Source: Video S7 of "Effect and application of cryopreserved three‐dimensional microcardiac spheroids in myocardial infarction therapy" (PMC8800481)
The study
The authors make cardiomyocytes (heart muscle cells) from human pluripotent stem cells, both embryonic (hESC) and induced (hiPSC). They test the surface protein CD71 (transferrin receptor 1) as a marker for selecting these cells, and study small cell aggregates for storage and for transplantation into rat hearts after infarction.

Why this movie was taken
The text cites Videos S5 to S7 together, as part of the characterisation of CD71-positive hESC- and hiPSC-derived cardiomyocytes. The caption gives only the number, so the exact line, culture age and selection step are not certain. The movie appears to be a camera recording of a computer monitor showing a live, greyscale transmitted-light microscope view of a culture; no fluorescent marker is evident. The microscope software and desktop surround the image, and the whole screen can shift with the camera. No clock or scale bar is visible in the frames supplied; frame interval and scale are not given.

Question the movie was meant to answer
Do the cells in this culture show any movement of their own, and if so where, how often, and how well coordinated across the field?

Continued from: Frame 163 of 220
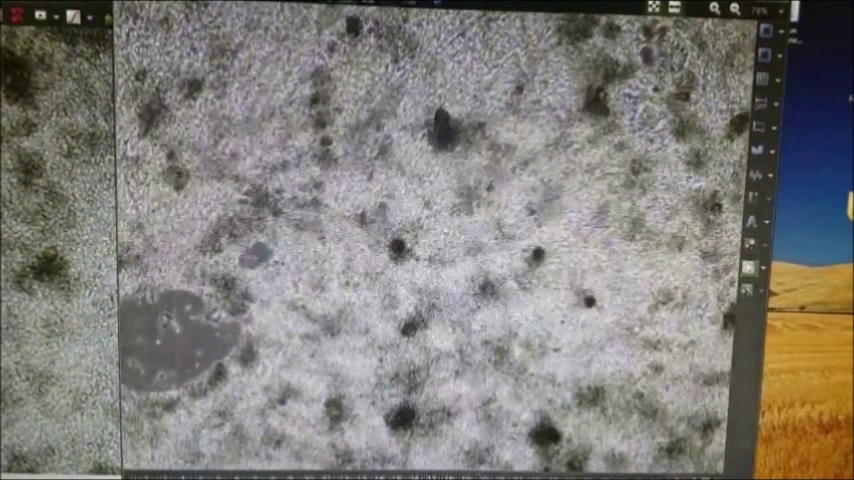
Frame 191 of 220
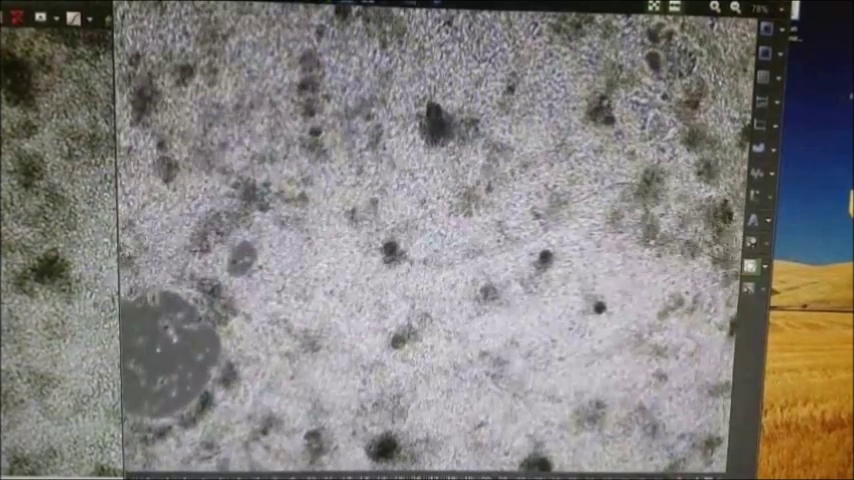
A new contraction front crosses the sheet, again starting in the upper tissue on the flank opposite the large gap. Before it arrives in the lower sheet, the middle clumps rise and the lower ones sink, lengthening the quiet cells between. The upper flank darkens, and bunching spreads inward past the large upper clump to the tissue above the large gap, while patches appear below the middle row. Cells between the middle and lower rows shorten by about 15%, first on the starting flank and later nearer the large gap, so active shortening follows the front.

The starting flank clears while the far side is still bunched. Then both sides relax, lengthening by roughly 15–20%, consistent with calcium removal freeing actomyosin. By the end, a strip at the edge of the starting flank, level with the middle row, darkens again.

This is the third wave in a row from that flank, starting about 17 frames after the sixth contraction, as the sixth did after the fifth. Such regular, short intervals fit a persistent pacemaker or a local circuit near or beyond that flank with slow gap-junction conduction, although the pull ahead of the front could assist.

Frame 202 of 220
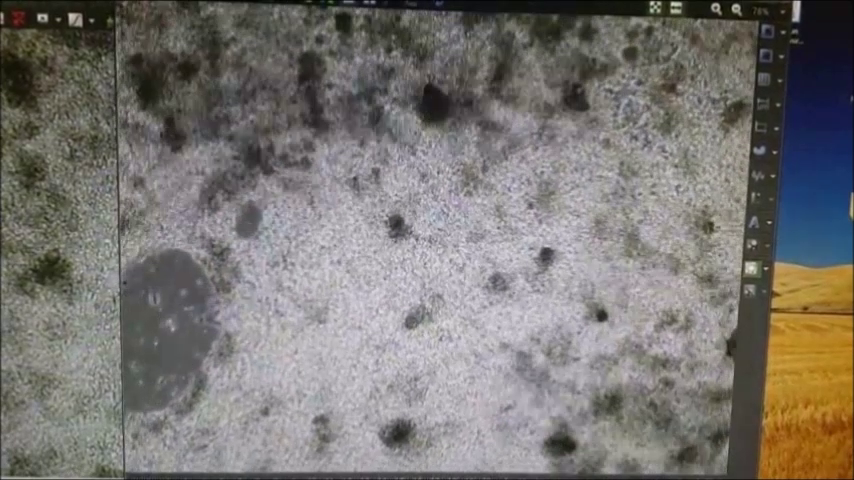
Two separate parts of the sheet contract while the tissue between them stays quiet. On the flank opposite the large gap, the strip that had begun to darken level with the middle row extends down to the lower corner over about ten frames. Dark patches form there, and cells between the middle and lower clumps at that edge shorten by about 20%. Nearer the large gap, cells between those rows lengthen slightly, so they are probably being stretched.

As this front reaches the lower corner, the upper corner above the large gap darkens. Bunching spreads inward along the upper margin and down toward the small gap, consistent with calcium-driven actomyosin contraction. The large gap ends nearly 30% longer as the upper and middle clumps near it rise. The far upper flank stays mostly clear; its clump is drawn toward the bunching.

The upper corner starts roughly 30 frames after the last upper onset, from the side that had always fired late in recent beats. This weakens the idea of one fixed pacemaker driving the whole sheet. Two separated active areas could reflect two pacemakers, stretch-triggered firing or a wave circling partly outside the field.

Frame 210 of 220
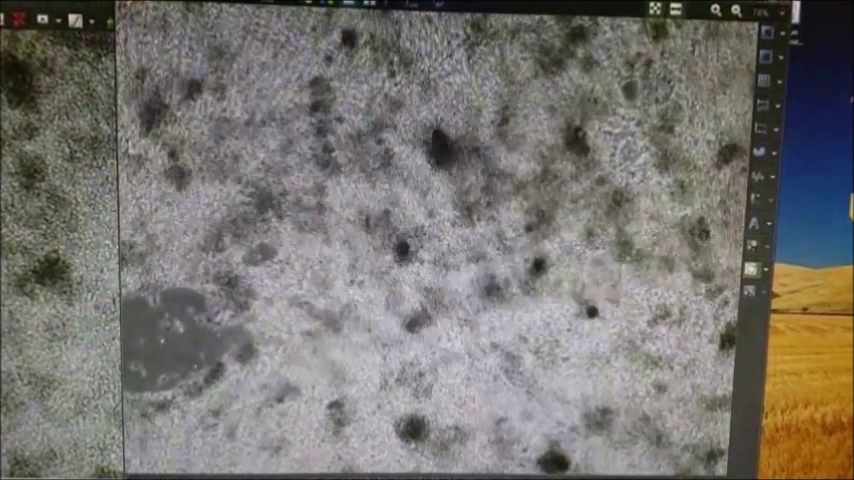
The contraction that began above the large gap now spreads down past the middle row and across to the far upper flank, while the tissue behind it lets go. Darkening first extends below the large upper clump, then reaches the middle clumps and the cells beside the gap. Cells between the upper and middle rows shorten by 15–20%. Nearer the gap, those between the middle and lower rows shorten by about 15%, so active shortening has probably replaced the earlier stretch there. The gap loses over a third of its length and is drawn out sideways as cells around its rim bunch.

The upper margin clears and lengthens by nearly a fifth. On the far lower flank, the patches fade and cells between the rows lengthen by a similar amount, consistent with calcium removal, plus pull from the advancing front.

That flank relaxes before the front arrives, so its contraction was not a downstream part of this front. A second pacemaker or a circling wave remains possible; recently active cells there may still be refractory.

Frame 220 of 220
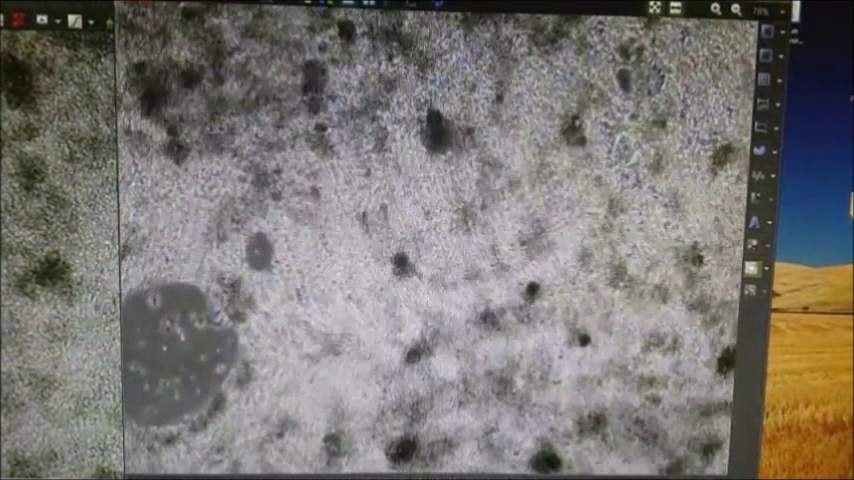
The front passes into the lower sheet while the tissue above relaxes, and then the upper corner above the large gap contracts again. After near-identical frames, the middle clumps drop and the small gap clears. Dark patches then gather toward the lower margin, and cells between the middle and lower rows shorten by about 10–20%, most on the far flank, so any refractoriness there has passed. Only afterwards does the upper corner darken and bunch, drawing the upper clumps up. The tissue above the middle row lengthens by 25–30% and the large gap by about 40%, through relaxation followed by this pull.

That corner restarts roughly 20 frames after its last onset, the far lower flank slightly sooner. These intervals are close to the 17 or so frames that separated the three waves from the opposite flank. A circling wave could produce such repeats, although a fast pacemaker or stretch-triggered firing would also explain them.

The movie therefore ends with clear, repeated beating. Contraction travels through mechanically linked and probably electrically coupled cardiomyocytes, but its route and interval vary, and the sheet never beats in unison.

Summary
The culture behaves as a mechanically continuous sheet of spontaneously contracting cells, most likely the study's stem-cell-derived cardiomyocytes. In other work, such cells depolarise themselves, and the calcium that follows drives actomyosin shortening. Here, active regions bunch and darken while quiet neighbours stretch. The upper tissue is already bunched at frame 1, so the movie probably opened mid-cycle. Four contractions then pass from upper tissue into the middle-to-lower sheet, which is shortest near frames 8, 28, 58 and 85. After a long pull, probably from beyond the field, three fronts in quick succession (upper onsets near frames 130, 148 and 165) cross from the flank opposite the large gap. From about frame 190, a front instead runs down that flank's edge, and a separate contraction starts above the large gap near frame 199. The latter crosses the sheet, and that corner restarts by frame 220. The sheet deforms strongly but largely recovers.

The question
Yes, the cells move on their own, and the movie answers this clearly. Clumps and gap margins move relative to one another far more than the slowly drifting monitor does, best seen in frames 1–30, 51–58 and 133–141. Movement involves nearly the whole visible sheet. The lower sheet contracts eight times; peak shortening recurs every 14–36 frames, with one interval near 60. Rate is answered only partly: no frame interval is given, and the displayed image refreshes only every few frames. Coordination is partial: fronts pass between regions (frames 74–88, 133–160, 202–220), but routes vary and the sheet never contracts in unison. Cell identity and electrical coupling are not shown.

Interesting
First, a pause is followed by three beats about 17 frames apart from one flank, and then the start site changes (frames 130–220). This could mean a circling wave or competing pacemakers; my confidence in re-entry is low to moderate. Re-entrant rotors can be induced in sheets of atrial-like hESC-derived cardiomyocytes (PMC5509676), so it is plausible. Wide-field voltage or calcium mapping would show whether excitation completes a circuit, and whether the large gap acts as an obstacle.

Second, tissue is often stretched before the front reaches it (frames 74–80, 116–141). Stretch could help trigger firing, or simply be passive. I am confident of the stretch, but not of its role. Mapping calcium with contraction blocked by blebbistatin, and separately with gap junctions or stretch-activated channels inhibited, would separate these.

Third, the sheet shifts and strains by tens of percent, and the large gap recovers most of its length (frames 1, 51, 220). The cells may be firmly joined to one another but loosely anchored below. I am moderately sure; overhanging tissue could mislead. Traction-force imaging, adhesion staining and optical sectioning would test it.

